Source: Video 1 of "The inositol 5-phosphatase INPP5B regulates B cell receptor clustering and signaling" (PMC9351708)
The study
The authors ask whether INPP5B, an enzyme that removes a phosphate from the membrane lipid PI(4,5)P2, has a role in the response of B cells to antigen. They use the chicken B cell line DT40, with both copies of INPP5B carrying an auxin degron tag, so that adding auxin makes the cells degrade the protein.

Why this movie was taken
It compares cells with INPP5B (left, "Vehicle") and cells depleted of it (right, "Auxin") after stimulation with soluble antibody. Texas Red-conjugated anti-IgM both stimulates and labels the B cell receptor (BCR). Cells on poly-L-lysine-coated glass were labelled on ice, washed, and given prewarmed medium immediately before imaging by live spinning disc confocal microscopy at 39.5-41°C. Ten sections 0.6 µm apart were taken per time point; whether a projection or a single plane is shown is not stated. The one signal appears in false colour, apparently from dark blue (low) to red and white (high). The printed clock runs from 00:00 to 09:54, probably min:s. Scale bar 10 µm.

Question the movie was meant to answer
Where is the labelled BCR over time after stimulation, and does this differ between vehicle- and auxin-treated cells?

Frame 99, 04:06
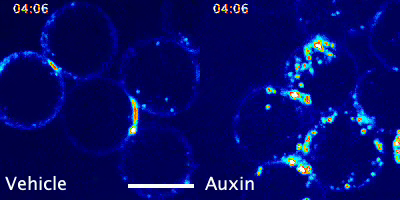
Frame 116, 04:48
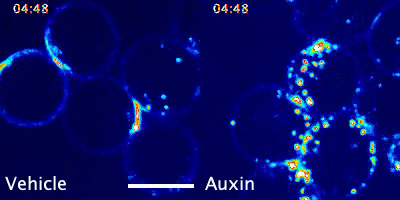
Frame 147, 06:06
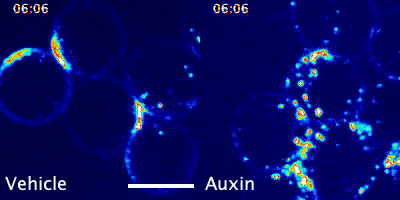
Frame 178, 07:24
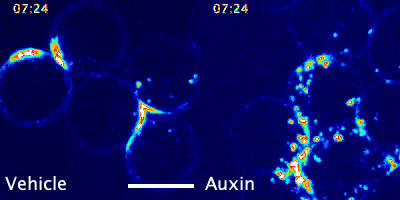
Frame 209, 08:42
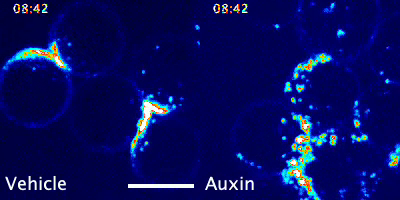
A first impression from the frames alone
A cap builds away from the contact, then moves as a unit around the cell to meet the neighbour's cap. Seen: the left cell's dense patch is first clear on its upper outer side at about 04:30-04:48, not at the existing contact. Over the next minutes its centre shifts around the cell toward the top, and its leading end joins the neighbour's crescent by 08:24. Inference: cap formation and attraction to a contact may be separate steps, with cell polarity reorienting toward the neighbour. Pure trapping at the contact does not explain an off-contact start. Rigid cell rotation could explain the movement.

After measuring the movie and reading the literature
Receptor cap slides around cell to neighbour's cap
In one antibody-stimulated B cell, a dense patch of antigen receptors slides round the cell surface until it joins the patch at the contact with a neighbour, but the image edge hides where it began and nothing shows that the neighbour attracts it.

What cannot be tested comes first. The movie shows one cropped plane of one label. It cannot show where the patch was born, its 3D path, what drives it, or whether the neighbour attracts it.

What can be seen is a slide. When B cells bind crosslinking antibody, their receptors gather into a cap. I fitted circles to five vehicle cells and plotted membrane signal against angle. In two of the five, a dense patch moves along free surface into a contact. In the left cell, the contact with the upper cell stays at 41-44° while a second patch, separated by a dim gap, moves toward it: between 390 and 510 s its leading edge goes from 93° to the 67° measurement limit and its trailing edge from about 140° to 114°, or 1.2-2.5 µm/min. By then the cell centre moves less than 2.5 px. The lower-right cell's ridge goes from 206° to 177° in 54 s, then enters a bright junction. The upper cell does not fit the pattern: its crescent forms beside the contact and first shifts slightly away. The middle cell has no such patch, and the right cell has only faint streaks.

The claim that the cap builds away from the contact is not established. The left cell enters from outside the image, and until 330 s the brightest point follows the crop edge. The patch may have formed on free membrane or against an unseen neighbour.

In-plane rotation of the whole cell is disfavoured, not excluded. The contact patch stays put, texture shifts about 8° in total in the cap's direction, less than the patch moved, and an internal spot moves the opposite way. The texture is the same label and the spot may be a travelling vesicle. Rolling through the focal plane remains open.

The patch does not simply hand its signal over: it loses far more than the contact zone gains, although the colour scale is non-linear and partly saturated. Internalisation is one possible reason.

Ordinary capping is the best account. The paper shows that caps need actin, form on cells with no visible contact and lie at contacts in touching cells. That actin flow drives this slide is inference (surface transport about 65%). Steering by the neighbour is untested (about 15%).

The paper scores caps yes or no, and Fig 1B at 5 min shows this patch before it slides. I found no description of the sliding in the passages read. V2 is a different assay. What remains new is a time course in two cells: a small new example of a known behaviour.

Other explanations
1. In-plane rigid rotation, about 10-15%. Against: contact patch does not turn; membrane texture at -115 to -30° shifts +2, -3, -5, 0, -2° per 24 s over 396-492 s (sum -8°), while an imposed -7.2° was read as -7 to -11° in 5 of 6 windows and failed in one; an internal spot goes the other way, 75° to 97°, over 372-408 s. For: the summed texture shift is in the cap's direction, so partial rotation is possible; the texture is the same BCR label and may carry pixel-grid/compression bias; the spot may be a travelling vesicle; 60-120 s lags were unusable.
2. Rolling about a horizontal axis, or a tilted cap crossing the focal plane, about 15%. Not excluded without the stack; a steady fitted radius (35.8-36.6 px) argues only against large focus change.
3. Patch first formed at a contact with an unseen neighbour beyond the left edge: cannot be judged.
4. Stage/group drift: rejected for the late sliding. The centre moves about 28 px right until roughly 340 s; afterwards x stays within 1 px and y within 2.5 px (0.4 µm), and angles are measured about the moving centre.
5. Gain in front and loss behind (trapping plus endocytosis) instead of transport. Fits the loss of signal and the internal spots under the cap after 516 s; saturation, bleaching or leaving the plane would also fit. Less good for the trailing edge advancing together with the lead.

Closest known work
Nearest, opened: PMC9351708 (source). Same movie; caps at one pole, actin-dependent, shown at contacts and on cells without visible contact. Left as new: the time course of an off-contact patch sliding into a contact patch, in 2 of 5 cells. PMC4031500 (opened, keyword passages): DT40 BCR clusters, capping mentioned only as a step before endocytosis; no cap tracking in passages read. PMC13723395 (opened, keyword passages): BCR synapses on patterned surfaces; nothing on a sliding soluble-antigen cap in passages read. PMC9398492 and PMC5732150 (abstract openings only): IgM patches/caps on leukaemia B cells; myosin 1g and CD44 capping. Classical work on immunoglobulin caps at uropods or contacts is recalled from memory only, largely outside this search; a lead, not a test.

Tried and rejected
Stage drift as cause of the late sliding. Repeated frames: playback padding only. Long-lag texture correlation: shifts scattered from -53 to +58°, unusable; replaced by 24 s lags with a synthetic rotation control. First lower-right cell mask contaminated by scale bar and lettering, redone. Right-cell peak test uninformative (peak at window edge). A bright diagonal streak in the upper cell's kymograph before 270 s is probably the clock lettering. Ten literature searches mostly returned unrelated 'cap' papers.

